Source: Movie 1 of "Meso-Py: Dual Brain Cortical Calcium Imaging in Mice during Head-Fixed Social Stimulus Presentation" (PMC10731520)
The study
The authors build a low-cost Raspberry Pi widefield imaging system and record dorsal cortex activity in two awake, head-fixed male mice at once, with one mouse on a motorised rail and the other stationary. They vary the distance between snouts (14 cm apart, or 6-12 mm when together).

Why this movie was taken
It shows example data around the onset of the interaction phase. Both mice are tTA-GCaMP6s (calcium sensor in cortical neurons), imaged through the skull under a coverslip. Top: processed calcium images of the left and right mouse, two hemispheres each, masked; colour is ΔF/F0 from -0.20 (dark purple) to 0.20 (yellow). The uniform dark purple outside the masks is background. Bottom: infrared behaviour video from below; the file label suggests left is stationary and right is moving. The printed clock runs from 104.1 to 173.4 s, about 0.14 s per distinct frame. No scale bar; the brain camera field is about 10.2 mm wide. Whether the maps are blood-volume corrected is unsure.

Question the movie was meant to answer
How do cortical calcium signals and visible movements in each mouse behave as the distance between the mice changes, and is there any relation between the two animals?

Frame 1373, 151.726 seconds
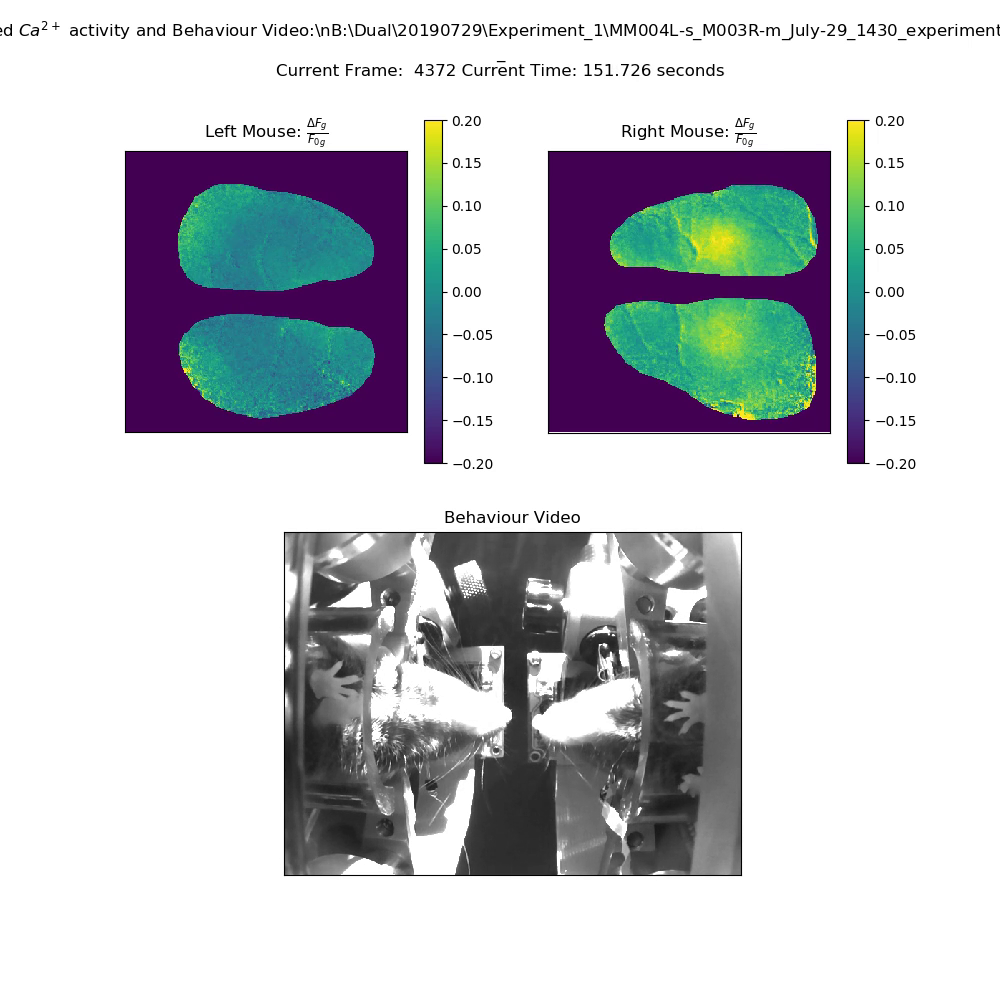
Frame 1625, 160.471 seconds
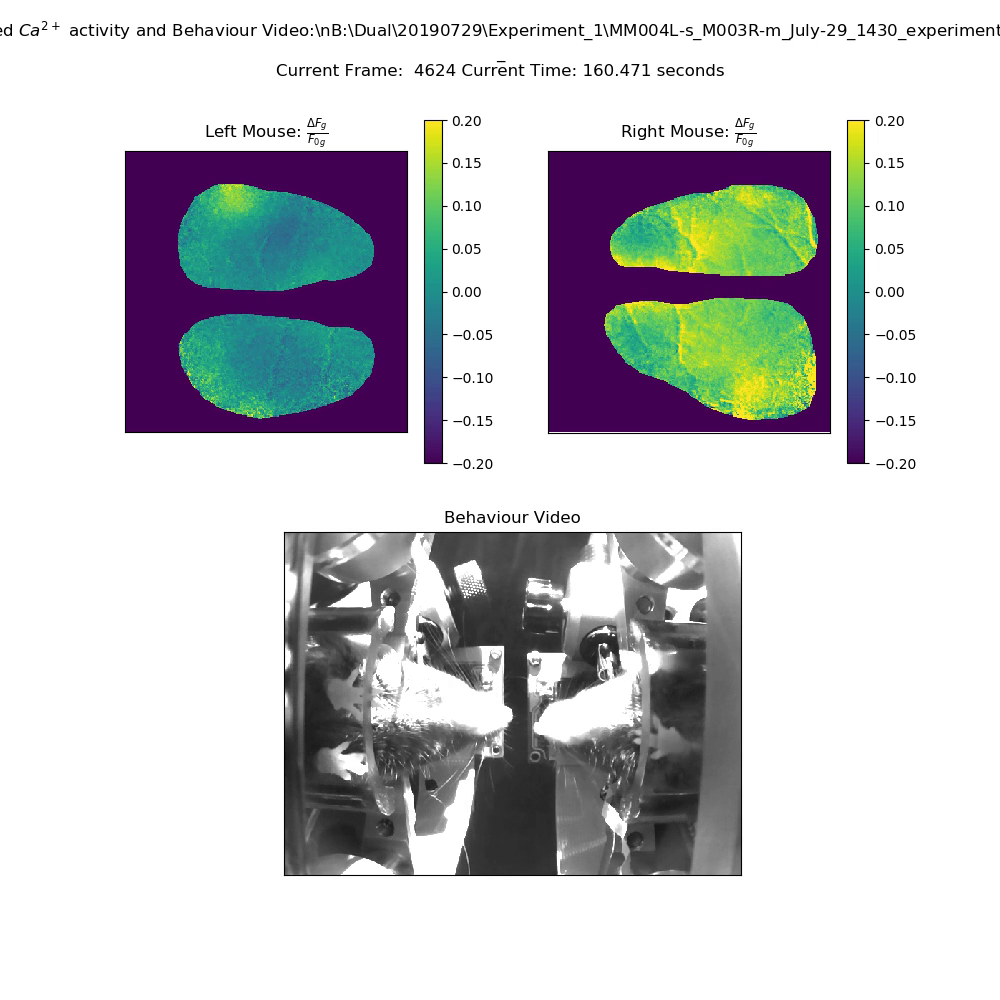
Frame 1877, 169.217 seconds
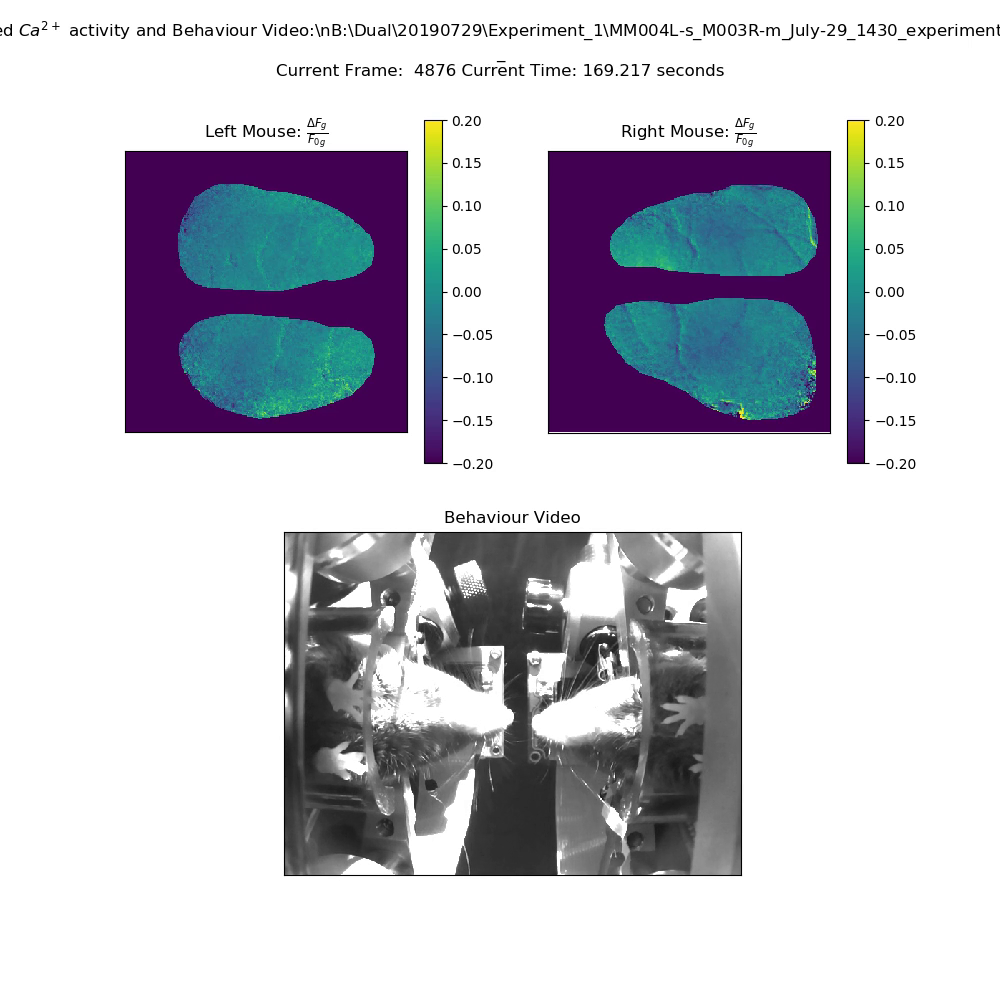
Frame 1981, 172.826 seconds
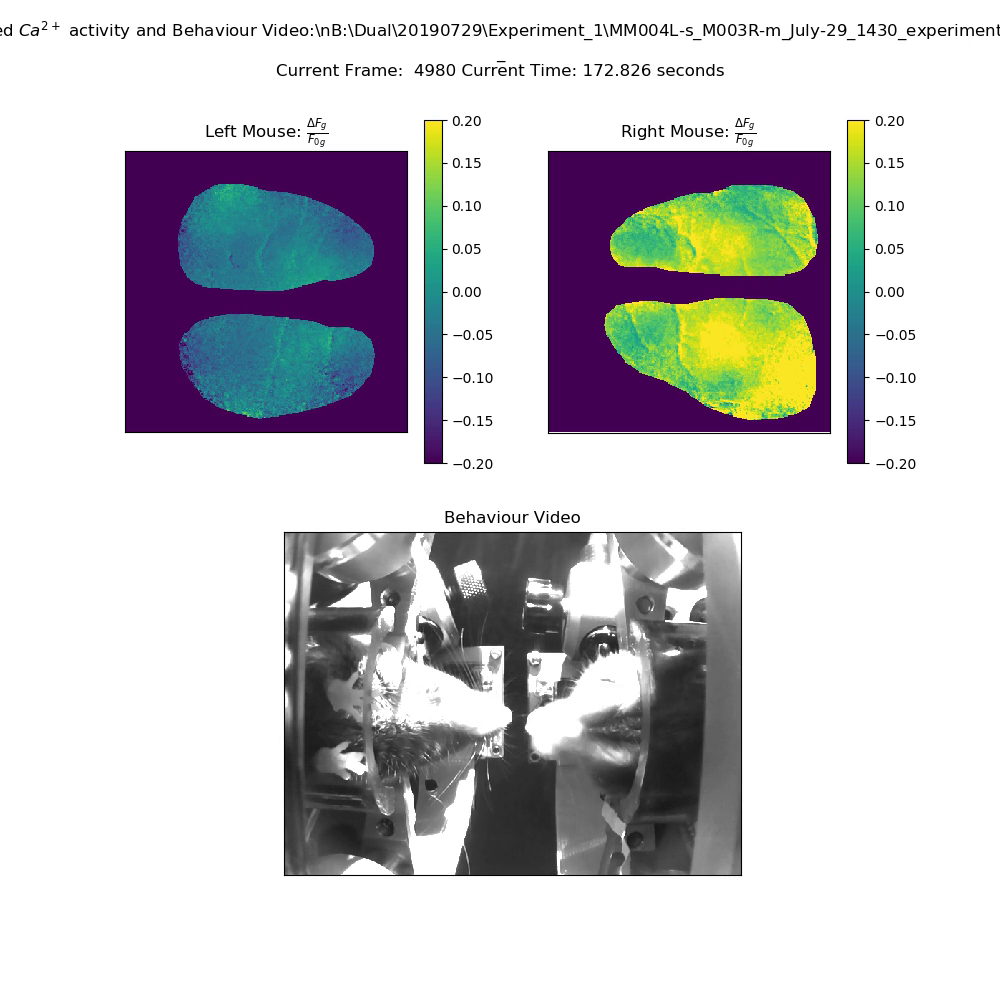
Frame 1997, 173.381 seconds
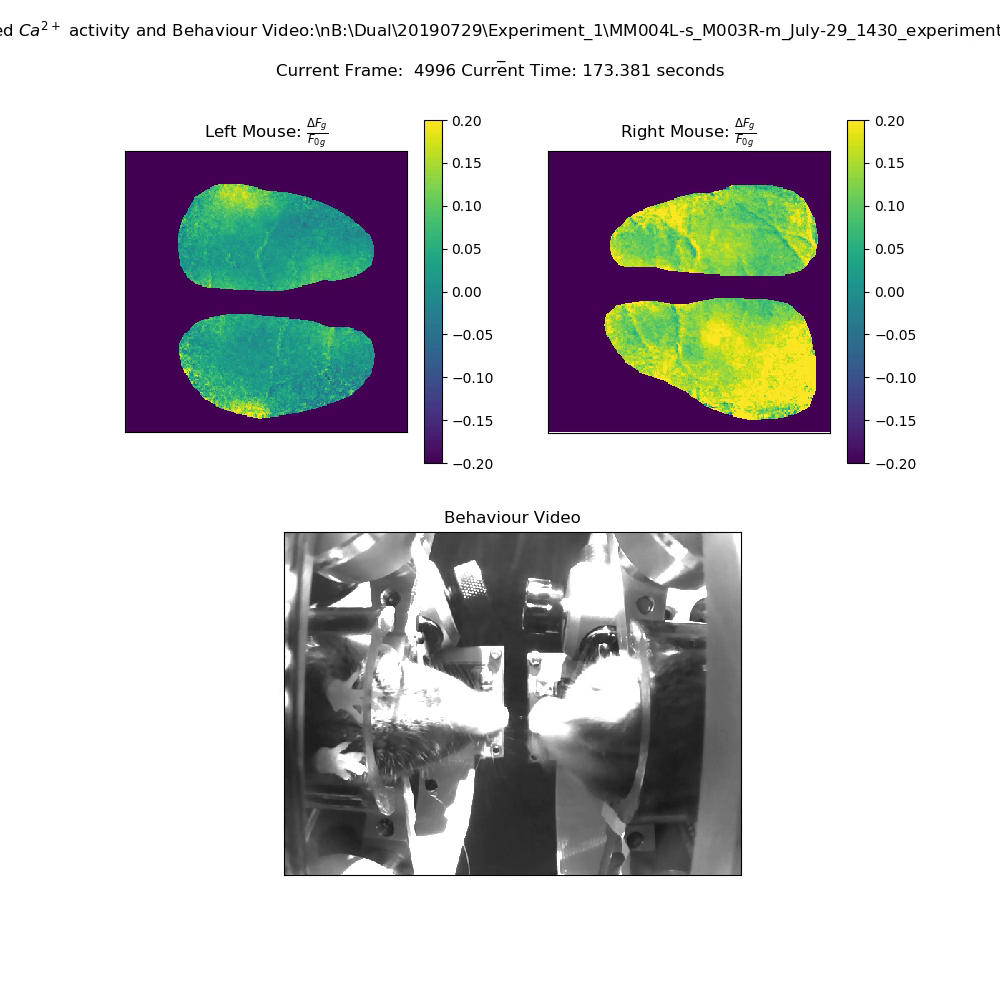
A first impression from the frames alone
Close mice twitch in quick succession, with the partner often leading by 0.1-0.3 s. Seen in the frames (earlier notes): paired face and whisker movements near 157.1/157.3, 158.3-158.9, 166.3 and 168.1 s, usually with the partner first and a weak cortical rise in both mice. Seven of eleven detected partner onsets after 149 s had a stationary-mouse onset within 0.6 s. Inference: one mouse's whisk may alert or touch the other, so arousal passes between them. The lag is only one to two distinct frames, so a shared sound or vibration that one mouse answers sooner is a strong alternative.

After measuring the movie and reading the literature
Close mice sometimes twitch one after the other
With two mice held nose to nose, six of one mouse's 14 sudden jerks were followed within about half a second by a jerk in the other, close to the number expected by chance, and four of the six were the ones picked out beforehand.

The tests that would decide this claim could not be run: the partner is out of view when the mice are apart, and there are no barrier or other trials, sound, vibration or resolved whisker contact. The test that could be run, onset counting against time-shuffled data, came out against frequent pairing.

After the moving mouse stops a few millimetres away, both animals fidget in short jerks of face, paws and body. Of 14 right-mouse jerks, 8 had a left-mouse jerk within 0.56 s in either order, against 7.55 by chance; 6 had one afterwards, against 4.5 (p=0.24). Four of those six are the nominated events. Of the other ten, two were followed, against 3.3 by chance (p=0.93).

The four pairs are nonetheless plainly visible. In difference images the right mouse's snout and cheek move while the left face and body are still, and the left moves one frame later, or three frames later at 166.2 s. One camera sees both mice, so camera synchronisation is not an issue, and fixed hardware moved by no more than 0.1 pixel. Each cortex brightens after its own mouse's movement, and both rise weakly at these four events. The left cortex does not respond reliably to right jerks in general, nor do its posterolateral patches.

One measure does favour an order. Left face motion best matches right face motion 0.14-0.42 s earlier (r=0.32, p=0.007; asymmetry p=0.017; both halves agree), and the nose regions agree. It weakens to 0.24 without the nominated windows, is not significant for paws (p=0.12) and is absent for whiskers. Several regions and thresholds were tried without correction.

The source paper already reports correlated behaviour of close mice, peaking at zero lag over a 20 s wide hump and reduced by barriers that stop whisker contact (Fig. 2d,e). It shows overlapping whiskers, no ultrasonic calls, no inter-animal rise in GFP mice, and small partner-movement contributions to the stationary cortex in open trials. It does not report a leader or a sub-second lag, and cautions about whisk timing. Grouped mice can precede one another in prefrontal field potentials (PMC11106301), a related idea at another level.

My reading is loose bout overlap with selected examples (about 0.65). Contact-triggered jerks (0.18) or a shared or transmitted disturbance (0.14) are not excluded; cause is untested, and the claim covers one pair in one 23.5 s window.

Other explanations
1. Contact or air-movement triggering by the partner on some events, about 0.18. For: directed cross-correlation; whiskers can overlap (Fig. 1d); barriers reduce the paper's behaviour correlation. Against: 2 of 10 other right jerks followed; whisker regions unpaired; no left posterolateral rise to unfollowed right jerks. Contact itself untested.
2. Shared sound or vibration, or the jerk shaking the shared table, answered sooner by one mouse, about 0.14. For: unequal latency would give a consistent order. Against: no visible rig motion above 0.1 px; acoustic foam; no ultrasonic calls detected by the authors, one example shown. Audible sound and sub-pixel vibration untested.
3. Image artefact, about 0.03. Against: jerks begin in different frames in separate regions; no repeated frames.

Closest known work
Nearest: PMC10731520 (opened), same experiment: correlated movement bouts around zero lag, with barrier controls. Left as new would be only a sub-second fixed order, which this clip does not establish. PMC11106301 (opened, passages): prefrontal field potentials in grouped mice, Granger tests show some mice precede others; shares the idea of a leading animal, but field-potential ratios and not twitch timing. PMC6789031 (opened, passages): neurons respond during rat social facial touch; one animal's response, not paired movement onsets. PMC4270083 (not opened, abstract only): calls aligned with whisking during facial touch in rats. PMC6903754 (not opened, abstract only): bursts of social acts in mouse pairs.

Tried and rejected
Frequent pairing in either order: 8 of 14, at chance. Whisker-fan regions: no paired signal. Rig shake: none above 0.1 px. Left-then-right order: never above chance. Cortical response of the left mouse to unfollowed right jerks: none. Right cortex to left onsets: none (0.000, p=0.47). Cortex-to-cortex lag: fast r at most 0.19 near the expected lag; the raw together value (0.42) is not distinctive, as the same measure reaches 0.49 before 121 s when apart, at another lag. Approach phase 141-148.5 s: negative at all lags (-0.07 to -0.42), dominated by stage motion and a large bout, so not a valid control. Left onset rate 0.47 per s together, 0.30 apart (2 onsets only), 0.25 in approach; the paper finds no change over trials. Not possible here: apart-phase or shuffled-trial pairing, barrier trials, sound and vibration, resolved contact.

